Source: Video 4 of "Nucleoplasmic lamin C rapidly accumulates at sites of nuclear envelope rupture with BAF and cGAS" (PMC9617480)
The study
The authors use a laser to rupture a small spot of the nuclear envelope in cultured mouse embryonic fibroblasts, and follow how nuclear lamins and other proteins behave afterwards by live imaging and immunofluorescence.

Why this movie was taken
It is part of a test of where in the nucleus any lamin C that responds to a rupture comes from. The cell is a Lmna-knockout fibroblast (no lamin A or C of its own) expressing lamin C fused to the fluorescent protein mEmerald, shown in grey in a single panel; brighter means more fluorescent lamin C. A 10 µm spot in the nucleus (red circle) is bleached with a 488-nm laser for 40 s, intended to remove fluorescence from mobile lamin C. Immediately afterwards a 2 µm spot at the nuclear envelope (yellow arrowhead) is hit with a 405-nm laser for 10 s to cause a rupture. Confocal images, about 10 s apart; the clock in the last frame reads 3 min 10 s. Scale bar 5 µm.

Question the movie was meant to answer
After bleaching and then rupture, how does the lamin C signal behave at the rupture site and in the rest of the nucleus?

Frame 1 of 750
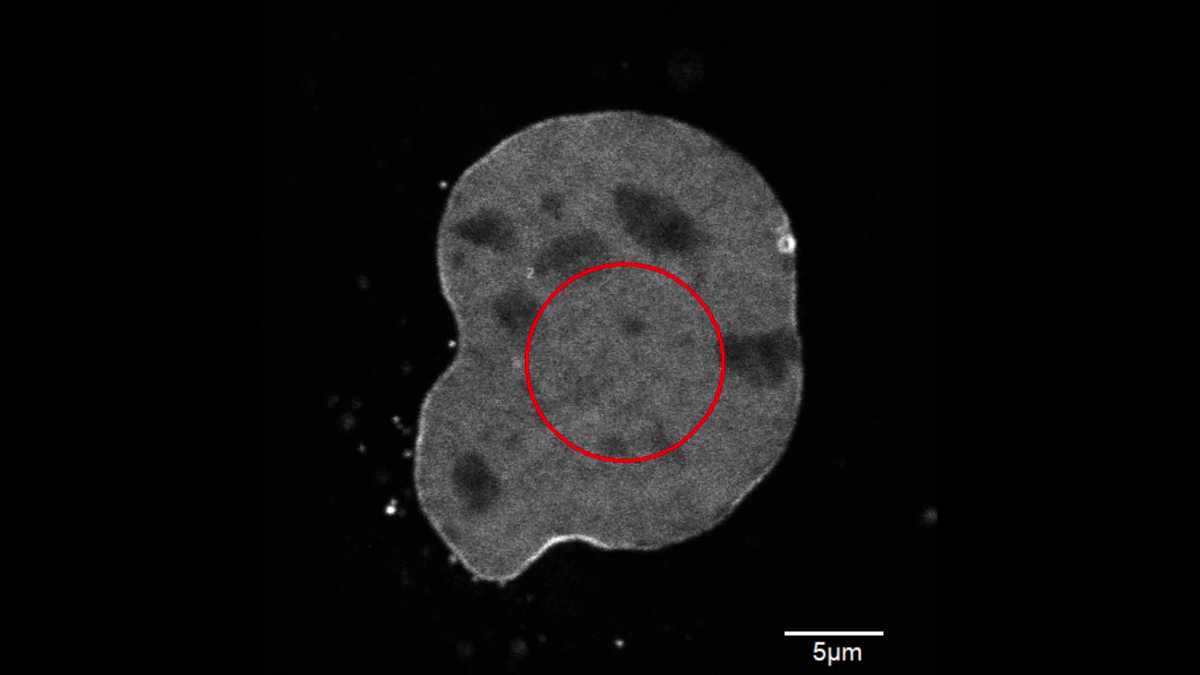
This fibroblast nucleus holds its lamin C in two pools: filaments assembled into the lamina beneath the inner nuclear membrane, and a nucleoplasmic pool that other work shows to be largely soluble and mobile. All the fluorescence comes from mEmerald-lamin C, the cell's only lamin C, and it lacks lamin A. Both pools are visible: a thin, brighter rim marks the lamina, while a strong, fairly even signal fills the interior except for dark patches, probably mostly nucleoli, that largely exclude the protein. The rim is brightest along an indentation of the envelope, perhaps because lamina is denser or folded there. The small bright ring at the opposite edge may be an envelope fold.

The envelope appears intact, since lamin C, which is imported through nuclear pores, stays inside and the cytoplasm is nearly dark apart from scattered puncta. The lobed outline fits the misshapen nuclei known from Lmna-null cells.

Bleaching has not visibly begun, as lamin C inside the circle is as bright as around it. Because the circle avoids the rim in this plane, mobile molecules diffusing through it over 40 s should go dark while the peripheral lamina stays fluorescent. Rupture will then test which pool supplies any lamin C response: a weak signal at the site would point to the bleached, mobile pool.

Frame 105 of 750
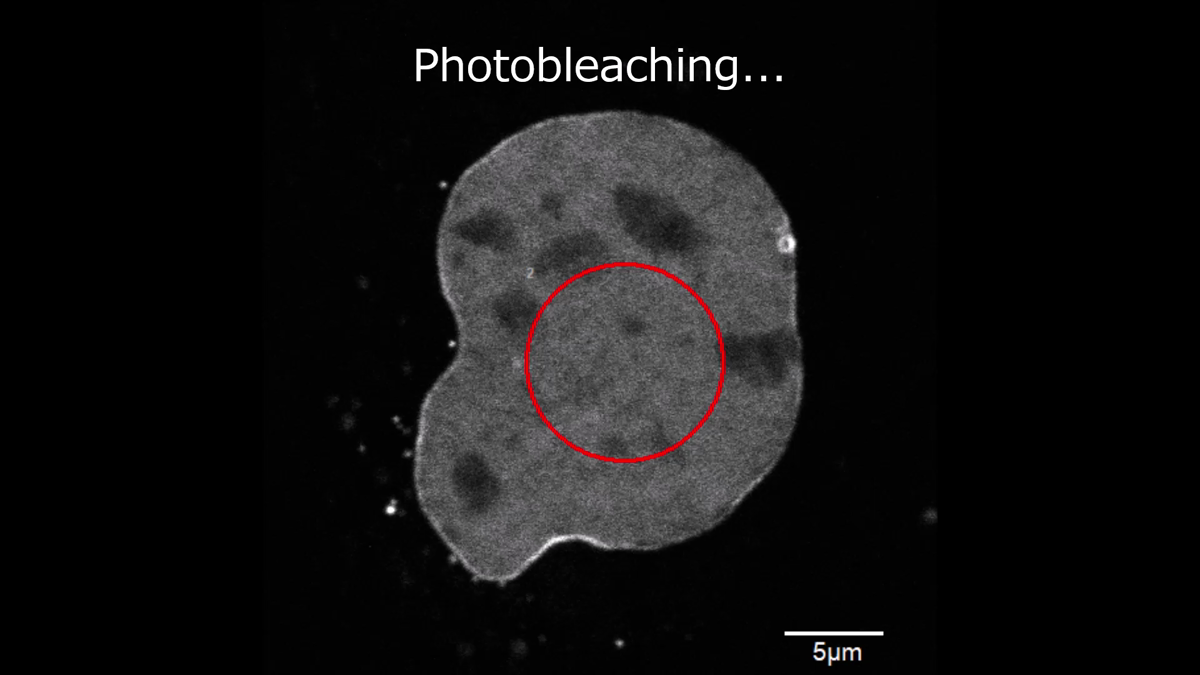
Lamin C shows no visible change over this interval: the nucleoplasmic signal inside the circle still matches its surroundings, and the lamina is as bright as before. The caption announces bleaching, but the picture repeats the pre-bleach image down to its fine grain, so it appears to be held on screen and cannot show how lamin C behaves during the 40 s exposure.

During that exposure, soluble lamin C molecules are probably diffusing in and out of the circle and losing their mEmerald fluorescence, so the loss should spread through the whole nucleoplasm, while lamin C fixed in the lamina outside the beam stays bright. The beam probably also crosses the lamina above and below this plane, so some assembled lamin C there may be bleached too. Bleaching should darken the molecules without removing them, leaving a mobile pool that could still respond to rupture unseen.

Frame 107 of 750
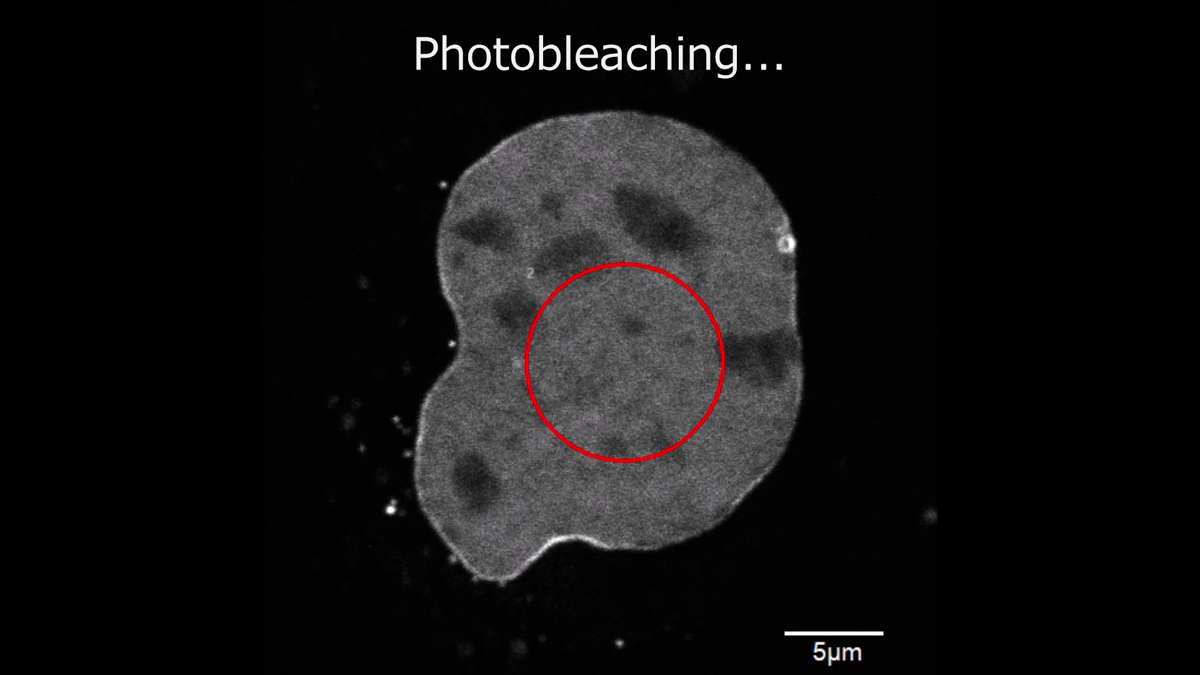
Lamin C shows no visible change here: the nucleoplasmic signal inside and outside the circle, the nucleolus-like dark patches and the bright lamina along the indentation all match the previous frame. Because this still appears to be the held pre-bleach image, the match says nothing about how mobile lamin C is or how far the bleaching has gone. The first image taken after the exposure will be the real test. If the nucleoplasmic pool mixes freely, its signal should fall across the whole nucleus while the rim outside the beam persists; if much of it is bound, the loss should stay largely within the circle.

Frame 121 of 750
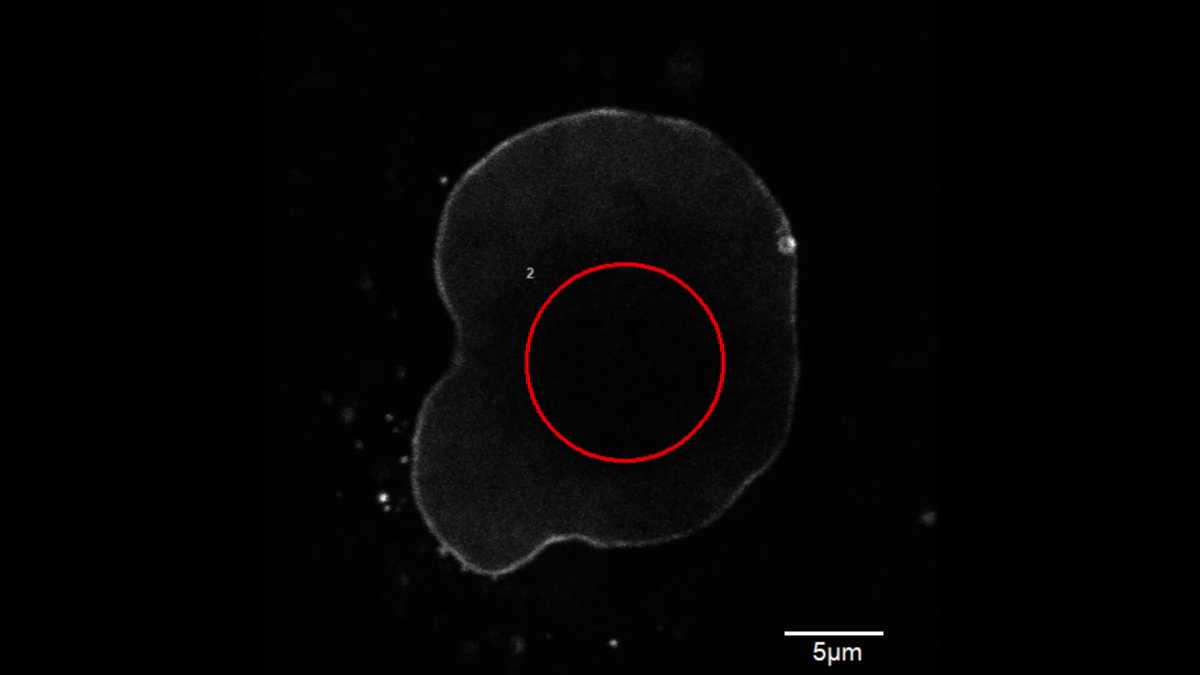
Most of the nucleoplasmic lamin C has lost its fluorescence across the whole nucleus, well beyond the circle, while the lamina survives as a thin, continuous rim. This fits a mobile pool: molecules probably diffused through the beam during the 40 s and went dark there, whereas lamin C assembled at the periphery stayed put. Scattered laser light could add some loss, but it would not easily explain why the interior fades so much more than the rim.

The loss is graded: nearly complete in the circle and about 70% in the far lobe. The signal left there may be slower or unmixed lamin C, or out-of-focus lamina above and below. The nucleolus-like patches no longer stand out, because the surrounding signal that outlined them is mostly gone. The rim is far from untouched: even its brightest stretch, along the indentation, is down by about half. Part of that is lost glow from the adjoining nucleoplasm, and the rest could be partial bleaching, exchange with the mobile pool or a slight focus change.

The outline remains intact and no rupture is evident. The nucleus now has a mostly dark, but presumably still present, mobile pool beside a visible lamina.

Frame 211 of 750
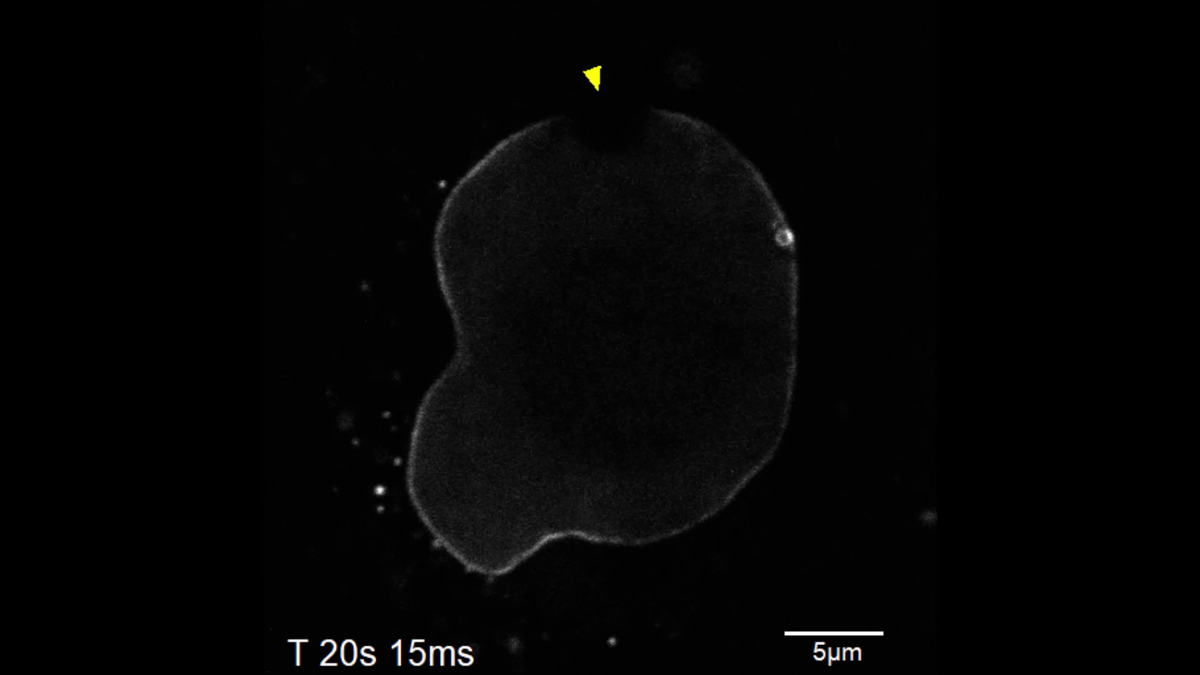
The laser has opened a local gap in visible lamin C at the envelope. The lamina was continuous at the target at time zero, lost its signal there by 10 s, and by 20 s is dark over roughly 4 to 5 µm, wider than the 2 µm target. The 405-nm beam probably both damages the envelope and bleaches mEmerald, so this gap could be broken lamina, darkened lamina, or both. Lamin C alone cannot prove rupture, and leakage from the dimmed pool would be hard to see.

The adjacent nucleoplasm also has a dark notch. Freely diffusing lamin C should refill it within seconds, so it may reflect exposure just ending, slower lamin C, or bleached lamina above and below this plane.

Meanwhile, the centre of the nucleus contrasts less with its surroundings than just after bleaching, as expected if the remaining mobile molecules are mixing. No lamin C accumulates at the site yet, and the lamina elsewhere stays continuous, without visibly shifting toward the gap.

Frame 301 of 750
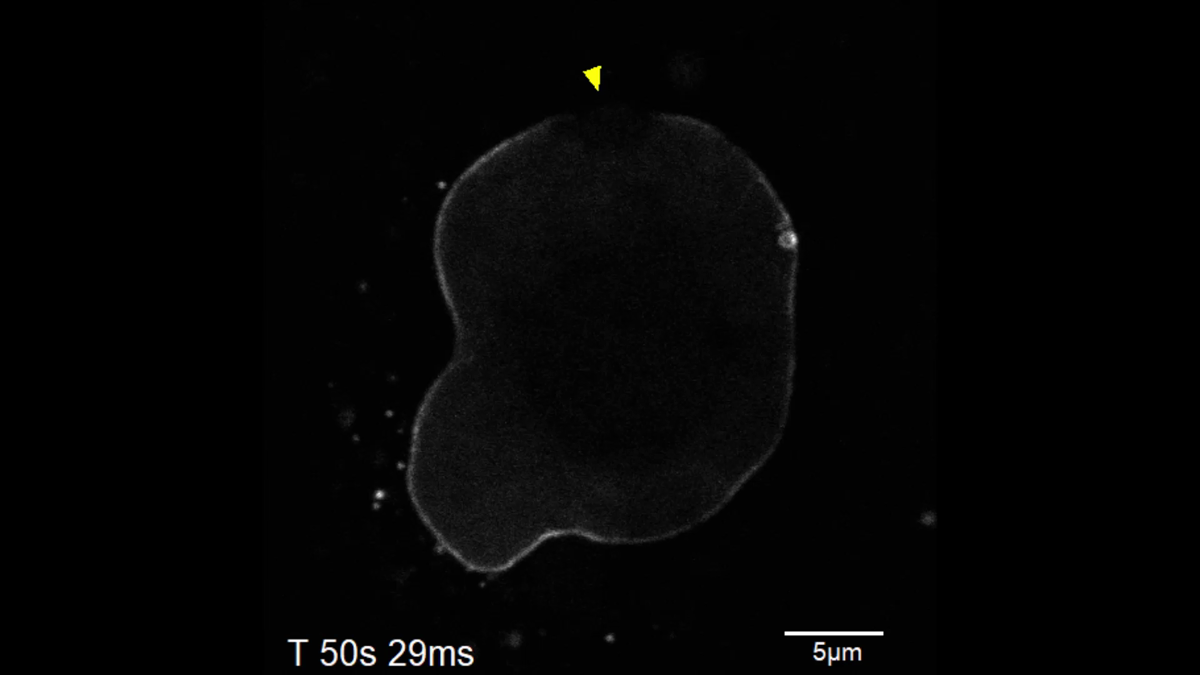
The lamina has not visibly resealed at 50 s on the clock, which starts just before the damage: its bright edges still end on either side of the target, with no strong lamin C signal bridging them. A very faint haze crosses the gap.

The adjacent dark notch refilled quickly but only partly. Most of its gain came in the first 10 s of this interval, and it has since nearly levelled off at well under half the signal of the neighbouring nucleoplasm. A fast step followed by a plateau fits a small mobile remainder diffusing in almost at once, while the missing part is probably slow or immobile lamin C, perhaps in the lamina above and below focus, that the laser bleached in place.

The contrast with an unbleached nucleus is already informative. In a companion movie of a wild-type fibroblast, lamin C forms a patch more than three times as bright as the nucleoplasm by this time after the same kind of laser damage. Here the lamina beside the gap neither creeps inward nor is obviously depleted, so assembled filaments give no sign of supplying a repair patch, while bleached mobile lamin C could still be gathering unseen.

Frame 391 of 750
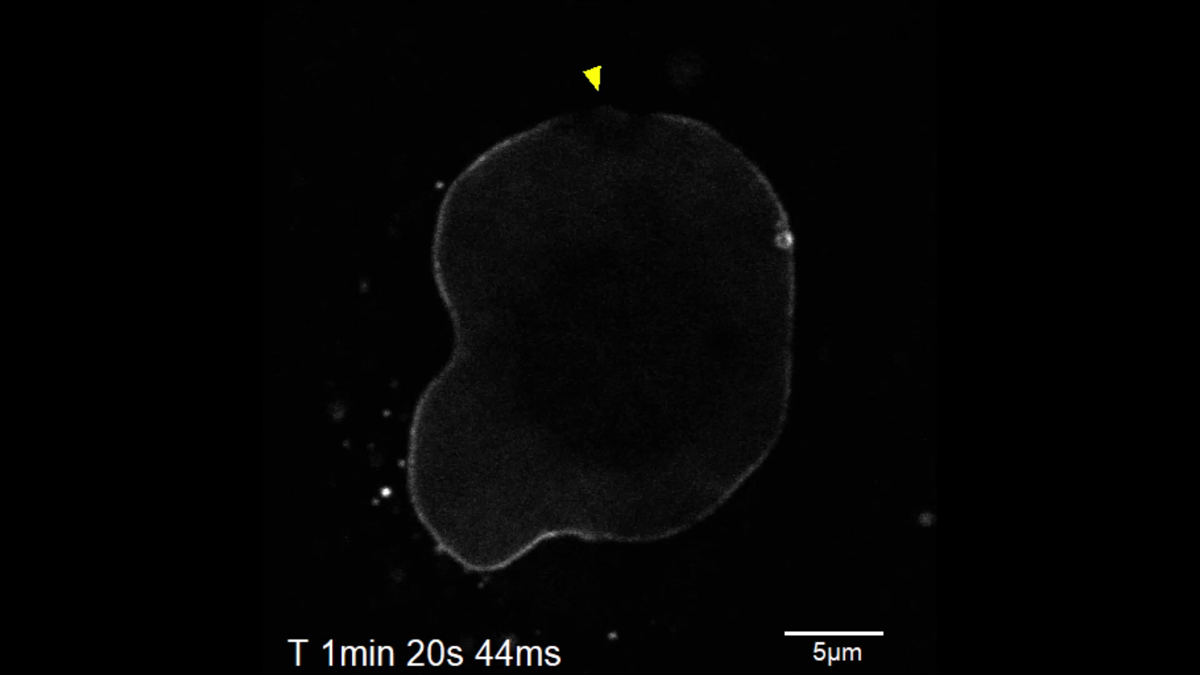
Lamin C still has not rebuilt a normal lamina at the target at 80 s: the bright edges on either side have not clearly advanced. The haze in the gap has begun to take shape as a small dome with a weak lamin C edge on its outer side, about twice as bright as the material just beneath it but far dimmer than the neighbouring lamina. The dome rises above the line joining the cut ends, roughly to where the old envelope lay rather than beyond it. It could be a trace of fluorescent lamin C gathering on exposed chromatin or membrane, or dim nuclear content held at the weakened spot.

The centre of the nucleus also stays dark, with a fairly sharp border that matches the bleached circle. The freely mobile remainder should have evened out by now, so much of the signal outside the circle is probably immobile, perhaps lamina above and below focus, and the dark disc is its bleached imprint. The assembled lamina still shows no migration toward the gap, consistent with its being a poor source for rapid repair.

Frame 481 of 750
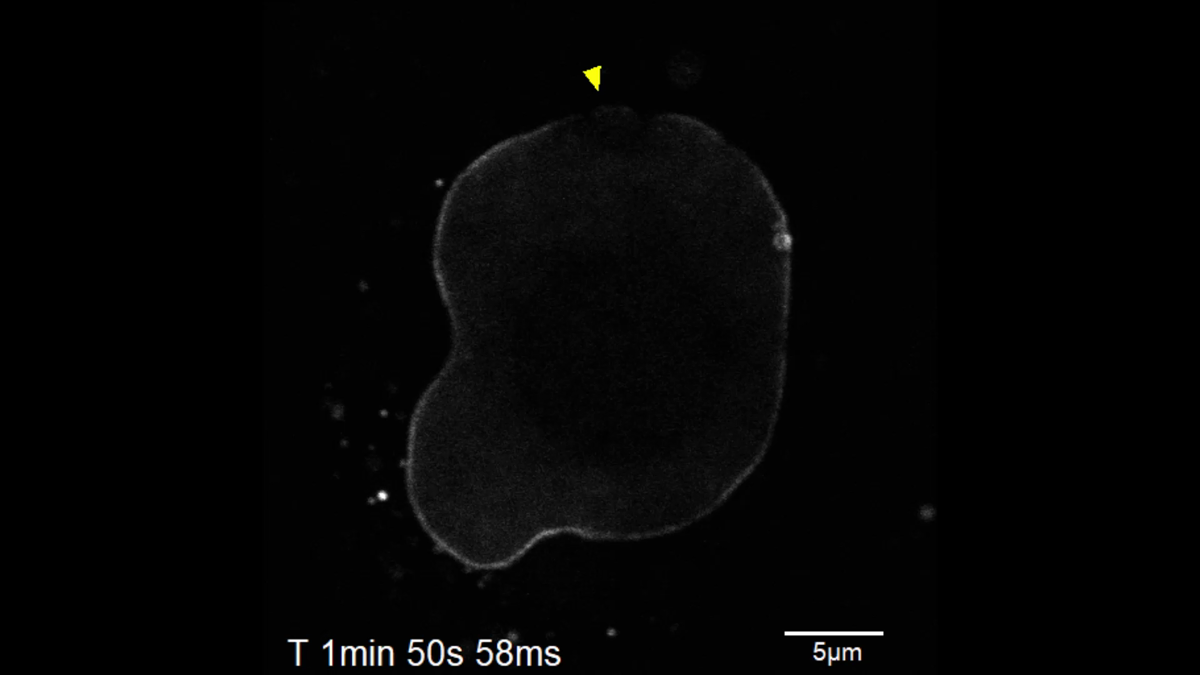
A weak edge of lamin C forms over the damaged spot and is brightest at about 90 s, then is already slightly dimmer at 110 s. It caps a shallow dome about 2 µm wide, and at its best it only matches the nearby nucleoplasm and reaches roughly a third of the brightness of the lamina beside the gap. The distinct edge suggests that a little still-fluorescent lamin C collected at the surface of the dome, since evenly dim nucleoplasmic protein alone would not brighten its rim. Bleached lamin C gathering there would remain invisible.

The cut lamina does not slide in to supply it. The end on the indented side stays where it was, while the end toward the small bright ring has dimmed and drawn back slightly, so filaments are not closing the gap. The dark, circle-shaped centre and dim lobes persist too, supporting a largely immobile residual signal.

The nucleus has also drawn in along its flank below the small bright ring, by roughly 0.3 to 0.4 µm. Loss of content through a rupture could do this, but so could cytoskeletal pulling.

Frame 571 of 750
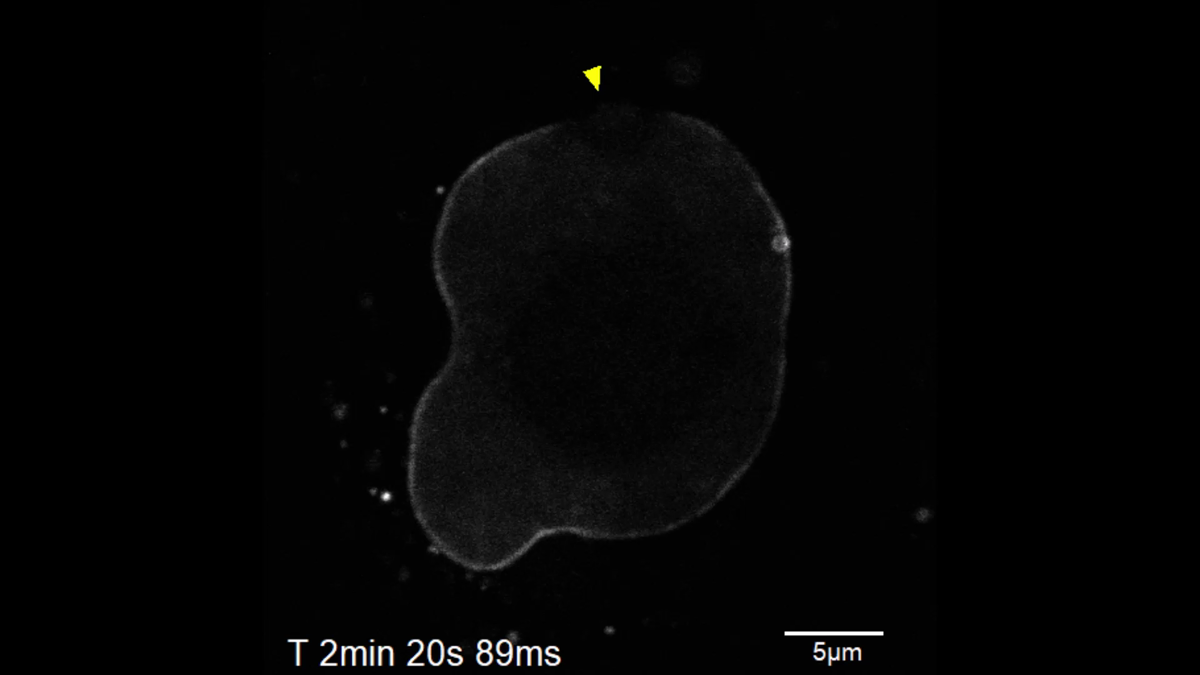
Lamin C still builds no bright patch at the damaged envelope at 140 s, and the weak edge over the dome is fading rather than filling in. The dome itself has not collapsed: its outer border holds its place while its interior stays dim. The small amount of fluorescent lamin C seen at its surface may therefore have dispersed, been bleached by imaging or been diluted by dark molecules; a local focus change is also possible.

The visible lamina has drawn back on one side only. Toward the small bright ring its end dims and retreats by about another half micrometre, whereas the end on the indented side barely changes. This could be local loss of lamina or the envelope tilting out of the plane there, but it is the opposite of filaments sliding in to close the gap.

Elsewhere the lamina stays continuous and the centre remains darker than the lobes. The flank below the ring has stopped moving in, but the shoulder between ring and gap is flattening. The cross-section is about 1% smaller than 30 s ago and 3% smaller than at 50 s, as modest loss of content or cytoskeletal force could produce. Any response by bleached, mobile lamin C would still be unseen.

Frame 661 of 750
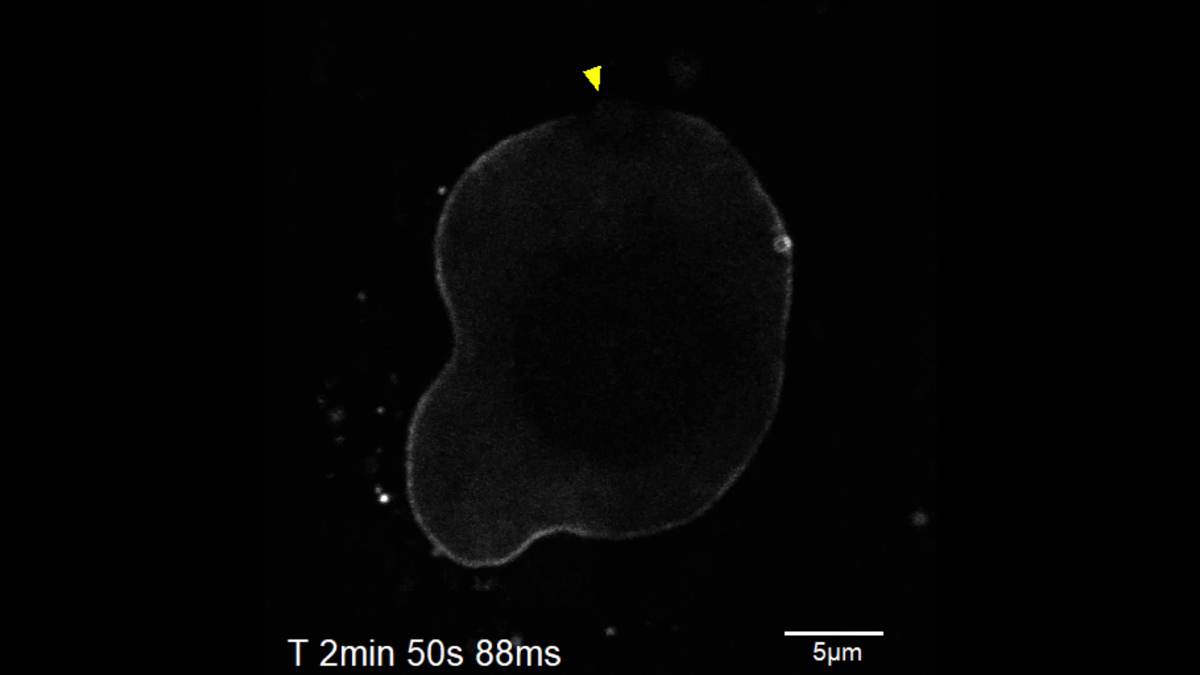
Lamin C still forms no bright patch at the damaged envelope at 170 s. The dome over the gap pushes out slightly farther, by a little over 0.1 µm, but its contents stay dim and its former lamin C edge does not return. A soft protrusion of nuclear content through lamina-poor envelope would look like this.

Neither cut end of the lamina advances: the end on the indented side holds its place and the opposite end stays faint and set back. The assembled lamina elsewhere remains continuous, but it has lost about a fifth to a quarter of its signal since the damage, perhaps through imaging bleaching, slow exchange or focus. That lost signal does not reappear at the site, so there is no sign that the lamina feeds it.

The dark centre persists as well, again pointing to residual signal that barely exchanges. By this time the unbleached wild-type nucleus in the companion movie carries a patch about five times as bright as its nucleoplasm. The missing patch here is therefore best explained by a response that draws on the mobile nucleoplasmic pool, now too bleached to see. Other work found the same: bleaching that pool before rupture greatly reduced lamin C accumulation (PMC8909658).

